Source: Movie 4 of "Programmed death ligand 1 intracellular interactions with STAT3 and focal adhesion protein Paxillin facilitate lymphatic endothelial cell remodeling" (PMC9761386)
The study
The authors ask whether a three-residue motif (TSS) in the cytoplasmic tail of the membrane protein PD-L1 matters for lymphatic endothelial cells. They use SVEC4-10, a mouse endothelial line described as lymphatic in origin, stably expressing GFP-tagged wild-type PD-L1 or a version with the motif changed to AAA (Pdl1 CyMt).

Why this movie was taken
It belongs to a set of eight in which a confluent monolayer was scratched with a pipette tip, switched to treatment medium and filmed live. Movies 3 and 4 are the interferon-alpha (IFNα) pair; from the listed order this one is probably the Pdl1 CyMt cells, but no label confirms it. Single grey-scale panel: SiR-actin, a live F-actin probe, in the Cy5 channel, 10x objective, brighter meaning more probe signal. The cell-poor central band in the first frame is the scratch. Images were taken every 10 min; no clock or scale bar is visible, and the delay from wounding to the first frame is unclear.

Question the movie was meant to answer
How do the cells and their F-actin behave around the scratch over time under this treatment?

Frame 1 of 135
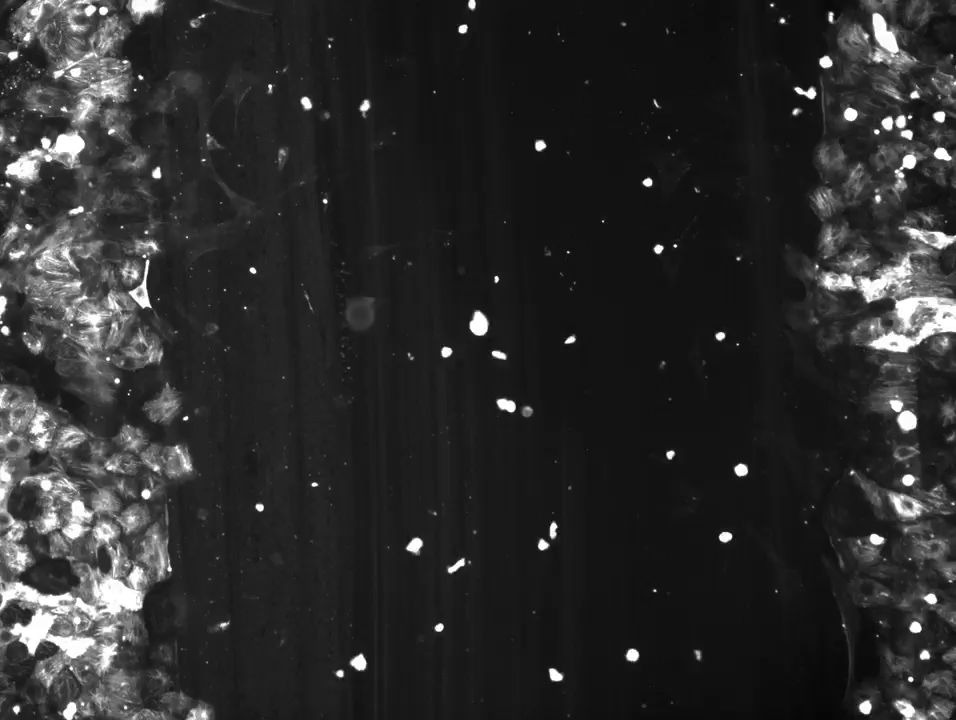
Lymphatic endothelial cells line vessels as a single-cell sheet held together by junctions and anchored to matrix through focal adhesions. When the sheet is broken, edge cells lose neighbours on one side. In other endothelia they respond by polymerising branched actin into lamellipodia, gripping the substrate and pulling with actomyosin stress fibres, while followers stay coupled behind them. This experiment asks whether that response, under IFNα, depends on the TSS motif in PD-L1's tail. In dendritic cells the same three residues are needed for normal migration (PMC11777207), and IFNα raises PD-L1 on immune cells through STAT3 and p38 (PMC6190899), so the mutant (probably these cells) tests whether the tail feeds into endothelial motility. The probe reports F-actin only, not PD-L1.

At this point the sheet is freshly cut or only slightly recovered. Two ragged fronts face a wide gap, and cells behind them carry dense, variously oriented stress fibres with no common alignment toward the wound. Behind one front the sheet already has a cleft and several dark openings, so it is not fully confluent, though very probe-poor cells could lie in them. Thin actin-rich lines run along parts of both margins, suggesting edge tension. One edge cell is drawn up into a compact, strongly labelled body with thin tethers, as a cell losing adhesion or entering mitosis would be. Very faint, spread cells already lie beyond the fronts, perhaps survivors of the scratch that hold little probe. Compact, intensely labelled bodies in the gap are probably rounded or dying cells and fragments.

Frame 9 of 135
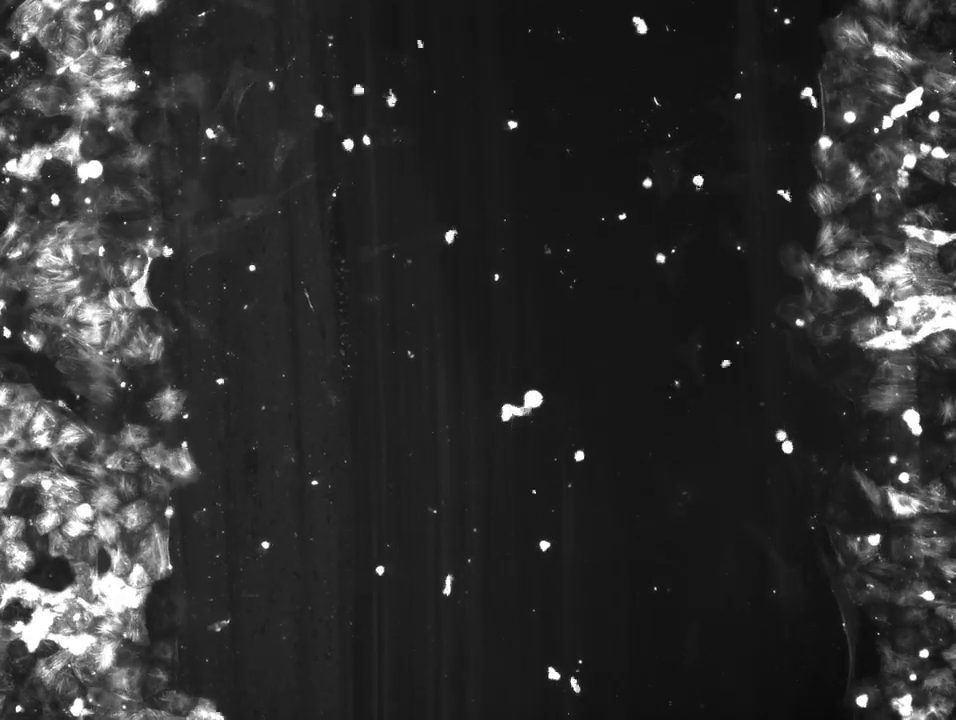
Over about 70 minutes the endothelial sheet barely advances, but one of its edge cells probably divides. The compact, tethered edge cell narrows at its middle within about 40 minutes into two adjoining lobes, still held by a long thin process above and a short one below, and by now both lobes are beginning to flatten. Rounding, a waist and two bodies on retraction fibres fit cytokinesis better than migration or death, although no DNA or spindle marker confirms it.

Elsewhere both fronts keep nearly the same outline, the gap narrows by only about 1%, and no broad lamellipodia are evident. The other edge cells are probably still in the lag before migration, when they must rebuild adhesions and polarise. IFNα or the PD-L1 mutation might prolong that lag, but this movie alone cannot say. Stress fibres behind the edge still show no shared orientation toward the wound.

The compact bodies in the gap shift abruptly between frames; several gather into a cluster, and none visibly spreads. This supports the view that many are detached, rounded cells or debris carried by the medium, so their movement is not wound closure. The very faint spread cells ahead of one front remain attached and change shape only slightly, with no clear migration.

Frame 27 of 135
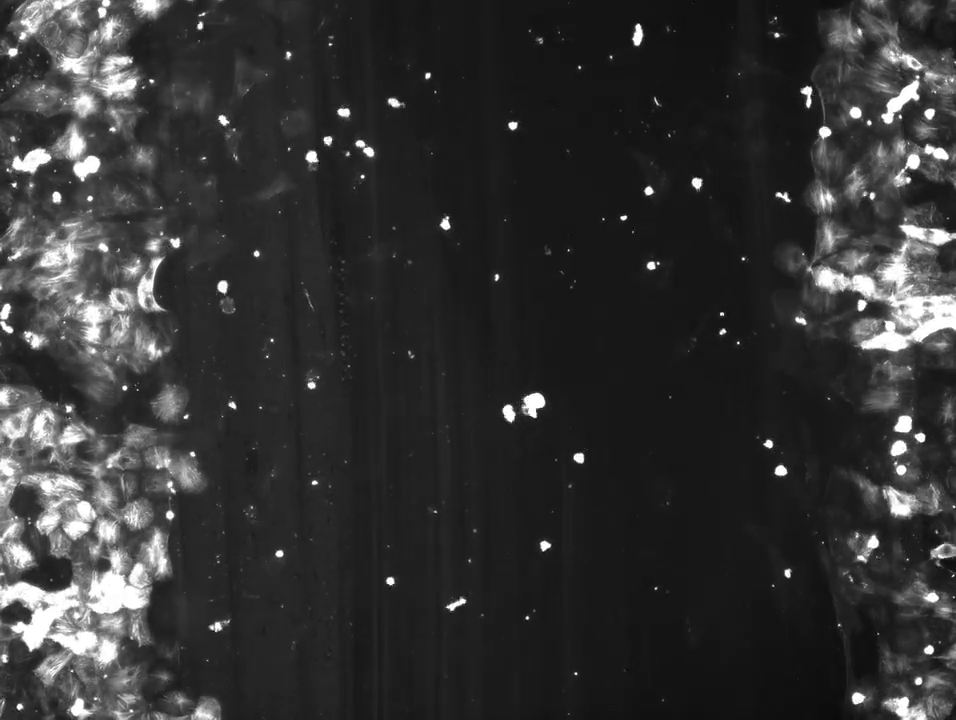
The endothelial sheet is still holding its position rather than closing the wound. After more than two further hours, 3.5 h into the recording, both fronts sit almost where they were, apart from small bulges where single edge cells have spread, and the gap is only about 2% narrower than at the start. A simple start-up lag is becoming a less convincing explanation, though IFNα, the mutation or scratch damage could each be responsible.

The cytoskeleton is not idle. The two lobes of the edge cell have flattened together, and their free margin has become one smooth, concave, F-actin-rich arc pinned at both ends. Two dark nuclear shadows lie within it, so the arc probably spans a pair of sister cells, or one binucleate cell. Its shape suggests actomyosin tension pulling inward between adhesions and outweighing protrusion. Deeper in the sheet another cell rounds for about 40 to 50 minutes, then shows a dense actin bar between two dim lobes that flatten, probably a second division. A neighbouring edge cell keeps a spread, rounded shape with radiating actin fibres and no clear polarity toward the gap.

The faint cells ahead of the front are live and dynamic: one long, thin cell has shortened and others have changed shape, without a steady course across the gap. A faint, speckled disc has also appeared beside a compact body; it may be a settling cell or a dying one.

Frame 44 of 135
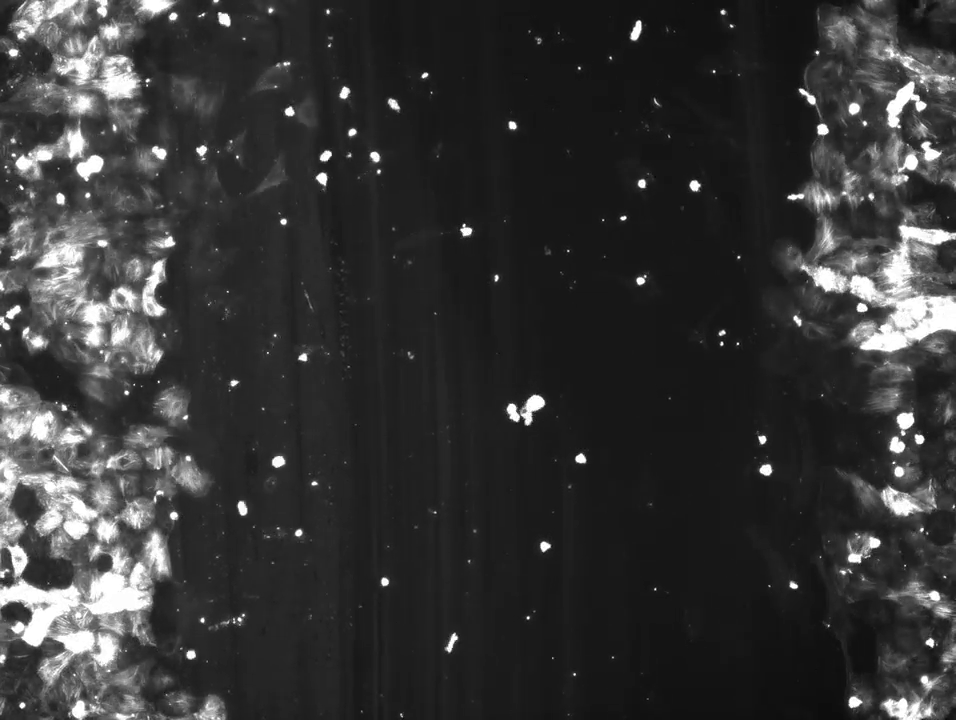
The endothelial sheet still fails to advance collectively across the gap, although individual edge cells keep remodelling. Over about 2 h 20 min both main fronts stay close to where they were, with the gap now about 3% narrower, and faint, spread cells protrude only slightly farther from the opposite front. Actin turnover and local protrusion therefore continue without becoming coordinated migration.

The concave arc keeps its crescent and even deepens, while the actin-rich bodies behind it thicken, most clearly toward one end. Tension along the free edge has probably been maintained as actomyosin bundles remodel, though focal adhesions and myosin are not labelled. Part of the opposite margin loses its long, smooth actin line as the cells beside it bow outward into the gap. Behind the first front, a spread cell next to one of the internal openings pulls in during the last 30 minutes to a compact, intensely labelled spindle. Mitotic rounding would look like this, but so would loss of adhesion.

Ahead of the front, a faint cell alternates between triangular and elongated shapes with little net displacement, suggesting protrusion and retraction without stable polarity. The speckled disc breaks into scattered puncta and fades, which favours a dying cell or remnant over a settling one. What role IFNα or the PD-L1 motif plays cannot be judged from this movie alone.

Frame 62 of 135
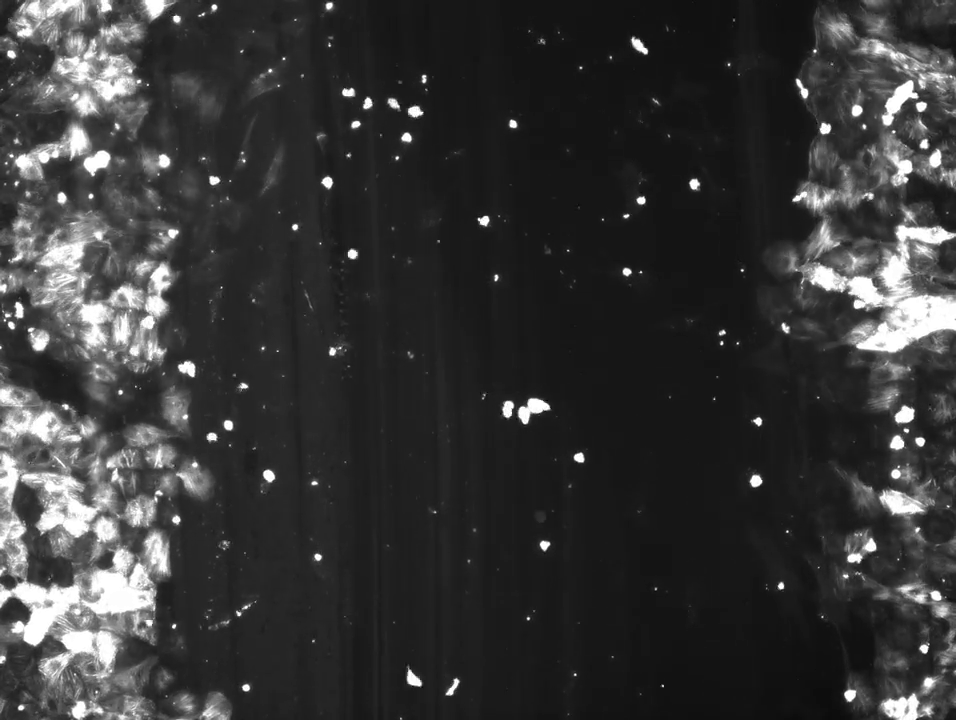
Just over eight hours into the recording, endothelial cells are dividing and remodelling actin without the sheet moving in. The cell beside the internal opening stays compact for about an hour, elongates, and gives two flattening bodies, each with its own nuclear shadow. On the front above, an edge cell pulls in sharply from the gap, stays an intense wedge for about an hour, then becomes two-lobed and flattens back over the vacated place. Both sequences fit mitosis and cytokinesis, although DNA is not labelled. Each temporarily withdraws a cell's grip from the sheet.

The concave arc gradually loses its hollow as the two bodies along it thicken into compact, adjoining cells. The shared edge has probably relaxed or lost an anchor, letting each bulge outward, but the front beside them does not follow. On the opposite front, one faint, rounded cell shows a clearer lobe into the gap, again a local change.

Ahead of the front, the triangular cell narrows into a spindle, broadens, then narrows again, and a second thin spindle becomes clear beside it. Both stay close to where they were, so these cells extend and retract without sustained traction in one direction. A third faint cell gathers within about 20 minutes into a small actin ring, then sends out a short process close by. It has rounded and begun to reattach rather than died.

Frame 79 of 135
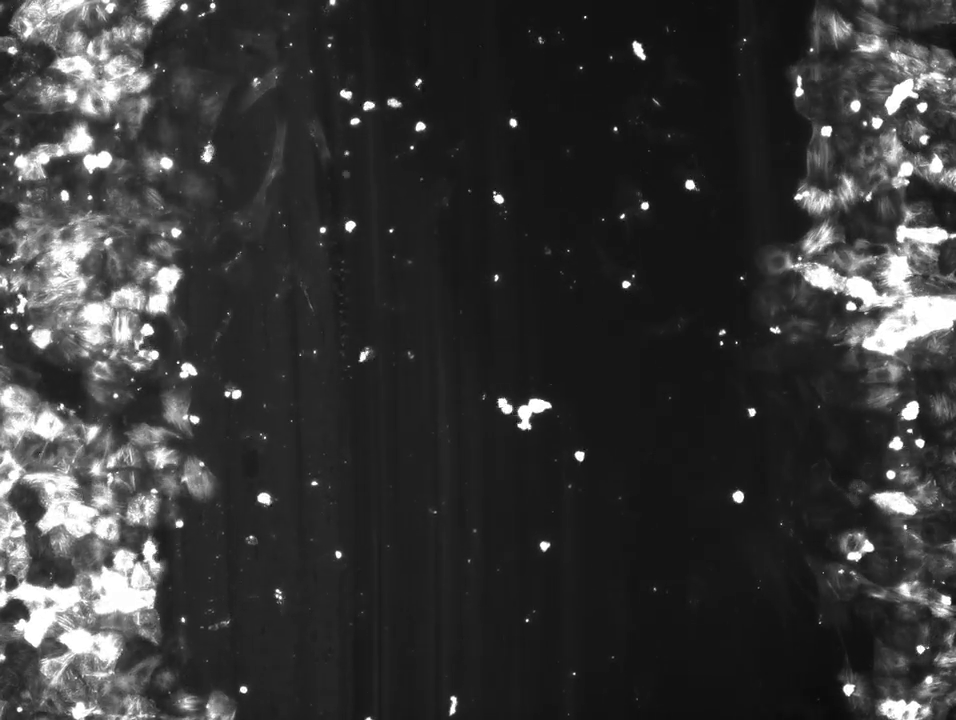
Endothelial cells are dividing at both wound margins, so the edge is renewing its cells while still failing to advance. On one front, a broad cell with parallel stress fibres gathers into an intense spindle on thin tethers, holds that shape for about an hour, then separates into two bodies joined by a dense actin bridge, which are now starting to flatten. Farther along, a neighbour draws in and begins to part over the same hour, briefly leaving a notch. At the opposite margin, a fan-shaped cell rounds to an actin-outlined sphere on a thin retraction fibre, and about an hour later pinches into two lobes that start to flatten and dim. Rounding, an hour's pause, cleavage and respreading identify mitosis and cytokinesis more convincingly than adhesion failure or apoptosis; the neighbour by the notch is the least certain case. In other cells, CDK1–cyclin B1 dismantles focal adhesions as mitosis starts (PMC9106588), which would explain why stress fibres vanish and the edge pulls back for a while.

The faint cells ahead of the front stay attached. One broadens, then appears to lengthen into a long, thin spindle, which probably includes a second faint cell overlapping its far end. The cell that had rounded up beside it flattens again into a second thin process. Neither leaves its place.

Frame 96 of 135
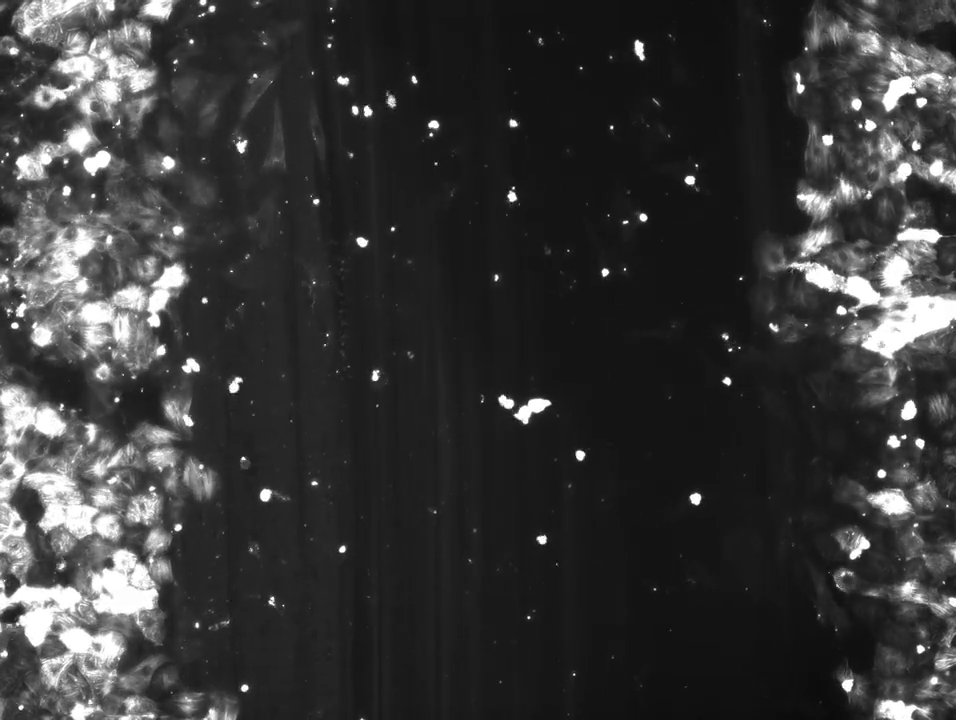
Nearly 13 hours in, newly divided endothelial cells are settling back into the margin, but neither front moves far and the gap is only about 4% narrower than at the start. On one front the two sisters lie side by side with fresh stress fibres about 80 minutes after separating, with a small actin-dense remnant between them. The nearby notch refills as its cells flatten. At the opposite margin the two lobes flatten into a low, faint patch. Division thus replaces what rounding briefly removed.

More cells are rounding. One behind the first front gathers into a strongly labelled ring on thin tethers, and an edge cell of the opposite front becomes an actin-outlined sphere; both resemble the cells that divided. A third, below the refilled notch, contracts to a ring whose fate is unclear. One of the internal openings, present from the beginning, becomes barer when a very faint cell in it contracts within about 10 minutes to a small intense body. Some retraction or death therefore also occurs.

Ahead of the front, the long spindle persists for nearly an hour, then shortens within about 30 minutes to a narrow triangle with a broad, actin-marked base. Tail release under actomyosin tension is likely, though neither adhesions nor myosin is labelled. A faint triangular body remains where its far end lay, showing that the long spindle was partly two overlapping cells.

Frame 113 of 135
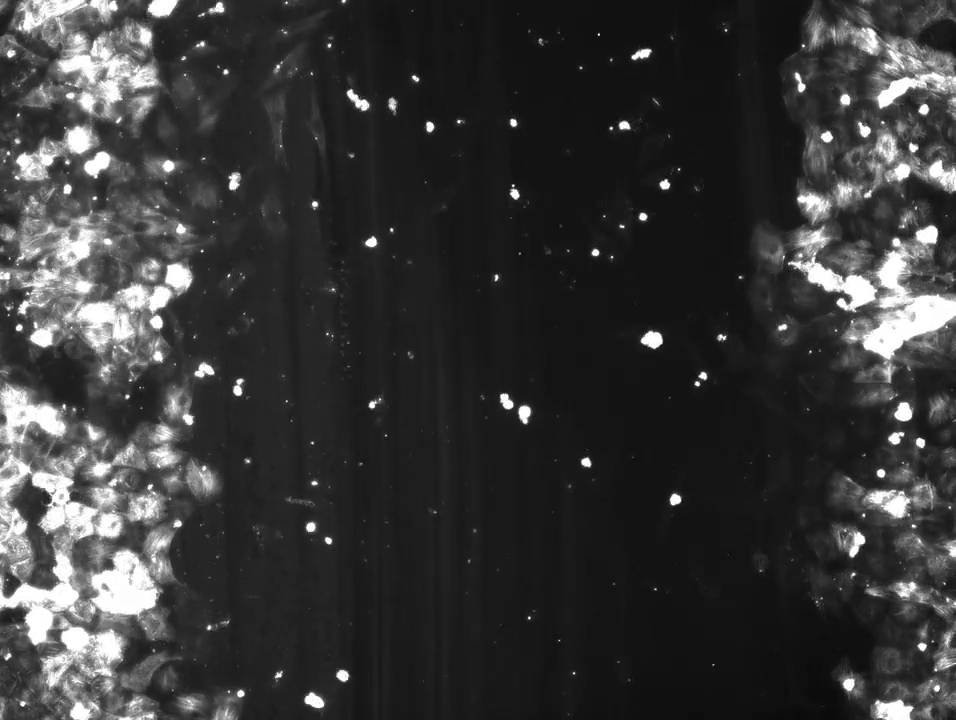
At about 15 hours, endothelial cells deeper in the sheet are dividing while the fronts stay nearly still. Behind one front, the ring-shaped cell on thin tethers splits into two intense bodies about 70 minutes after it rounded, and both have flattened. Beside an internal opening, a cell with parallel stress fibres draws in within about 20 minutes, stays compact and becomes star-shaped on thin fibres; it follows the same course but has not yet split. At the opposite margin, the actin-outlined sphere keeps a dense cap for about 50 minutes, then gives way to an actin speck amid low, faint cytoplasm. Division and respreading are likely there, but such dim cells make detachment hard to exclude.

At the edge, the two sister cells of the earlier division have acquired one smooth concave margin with curved fibres, suggesting that renewed tension is carried across both. Not every contraction is mitotic: in the opposite sheet an elongated, very intense cell shortens over about 90 minutes to a compact body, leaving a rounded fragment, and does not cleave or respread. Retraction or death fits better.

Thin, probe-poor cells on that front bulge slightly farther into the gap, the most convincing local spreading there. Ahead of the other front, the triangular cell narrows to a spindle, then broadens again in nearly the same place, so it still cycles protrusion and retraction without lasting polarity.

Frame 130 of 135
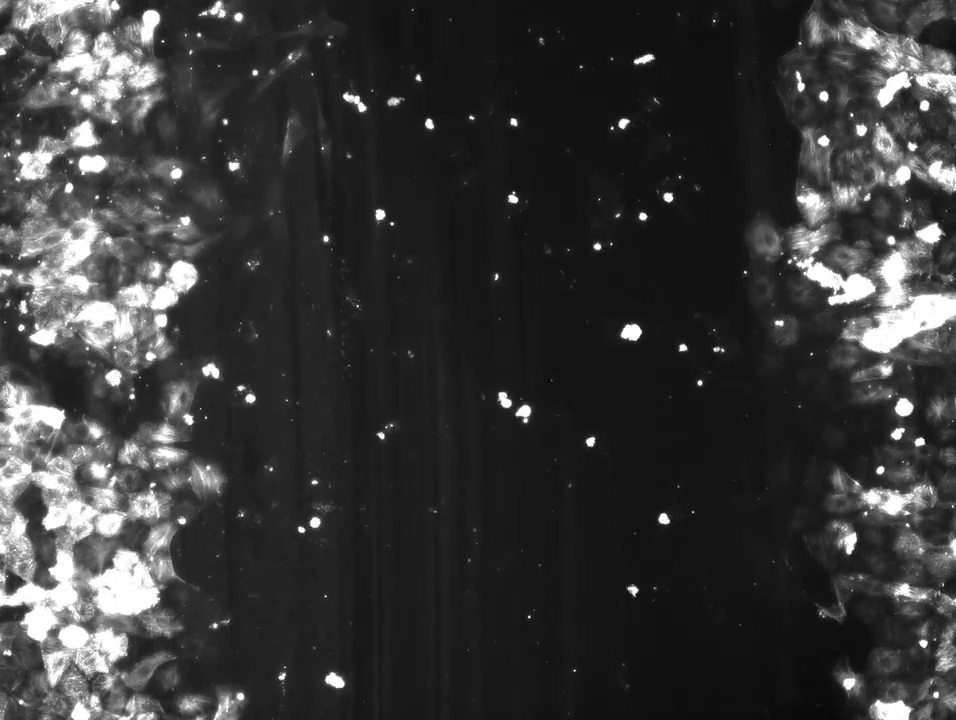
At about 17 hours 20 minutes, the endothelial sheet still does not migrate as a unit, although cells keep dividing, protruding and contracting. The star-shaped cell beside the internal opening splits about 90 minutes after it first drew in, and by now two low cells with separate nuclear shadows occupy its place, which supports mitosis over detachment or death. In the opposite sheet another cell rounds beside a bundle of stress fibres into an actin ring for about 50 minutes and then flattens out of view, probably also dividing.

Ahead of one front, the triangular cell shortens into a compact, actin-dense chevron within about 90 minutes, then lengthens again over the next 50, separate from a faint spindle beside it. The cell evidently retains working adhesions and actin assembly, and its modest shift runs along the scratch rather than across it. On the front itself, an edge cell pushes a thin, pointed process slightly farther into the gap. The concave edge of the two sister cells persists with its fine actin border, consistent with sustained tension.

On the opposite front, the probe-poor, rounded cells stay attached and show clearer actin, though continued probe loading may contribute, while a flat edge cell farther along contracts within about 40 minutes into a hooked process. Local force is therefore still being generated, but it is not coordinated into closure.

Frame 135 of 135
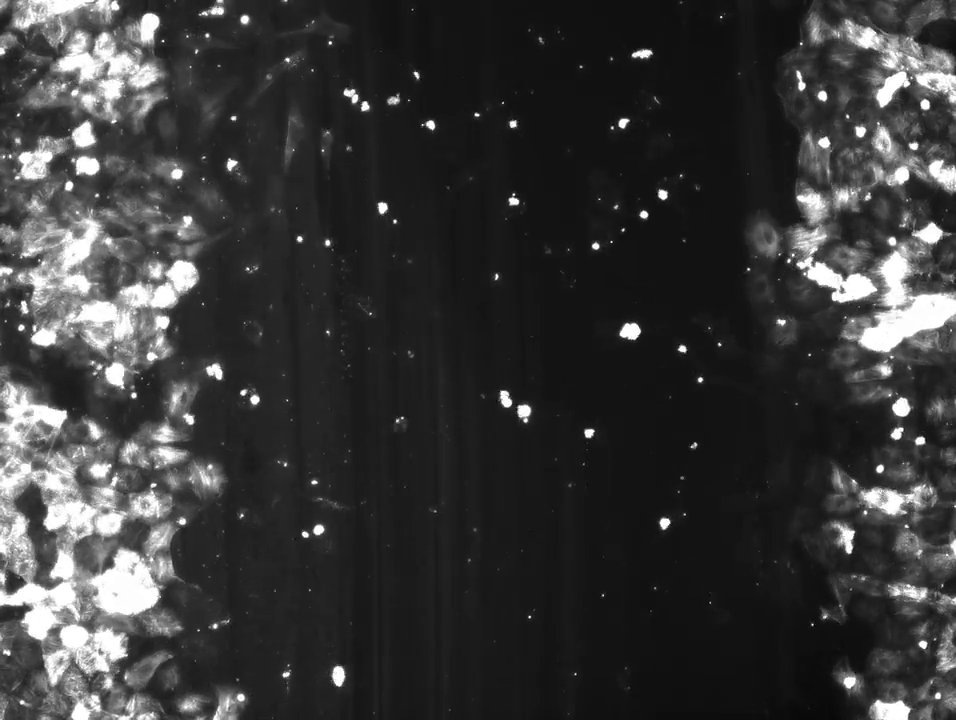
In the last 40 minutes the endothelial sheet stays put, and the visible activity is again confined to single cells. Ahead of one front, the faint spindle beside the triangular cell stays extended for about half an hour, then shortens within the final 10 minutes to a small body with a denser actin spot at one end. Fast shortening after a stable phase suggests an adhesion let go under actomyosin tension, though rounding for division or the start of death is possible. Its triangular neighbour keeps its shape and place, so the cause is probably local to that cell. The pointed process on the front creeps slightly farther into the gap. The hooked process opposite draws back its outer limb while actin gathers into a dense spot near its tip, consistent with a withdrawing protrusion.

After about 18 hours the gap between the main fronts is only about 5% narrower, although cells still assemble actin, protrude, contract and have repeatedly divided. What is missing is coordinated, lasting polarity toward the wound rather than living cells or contractile force. Whether IFNα or the motif contributes needs matched cells and replicate wounds.

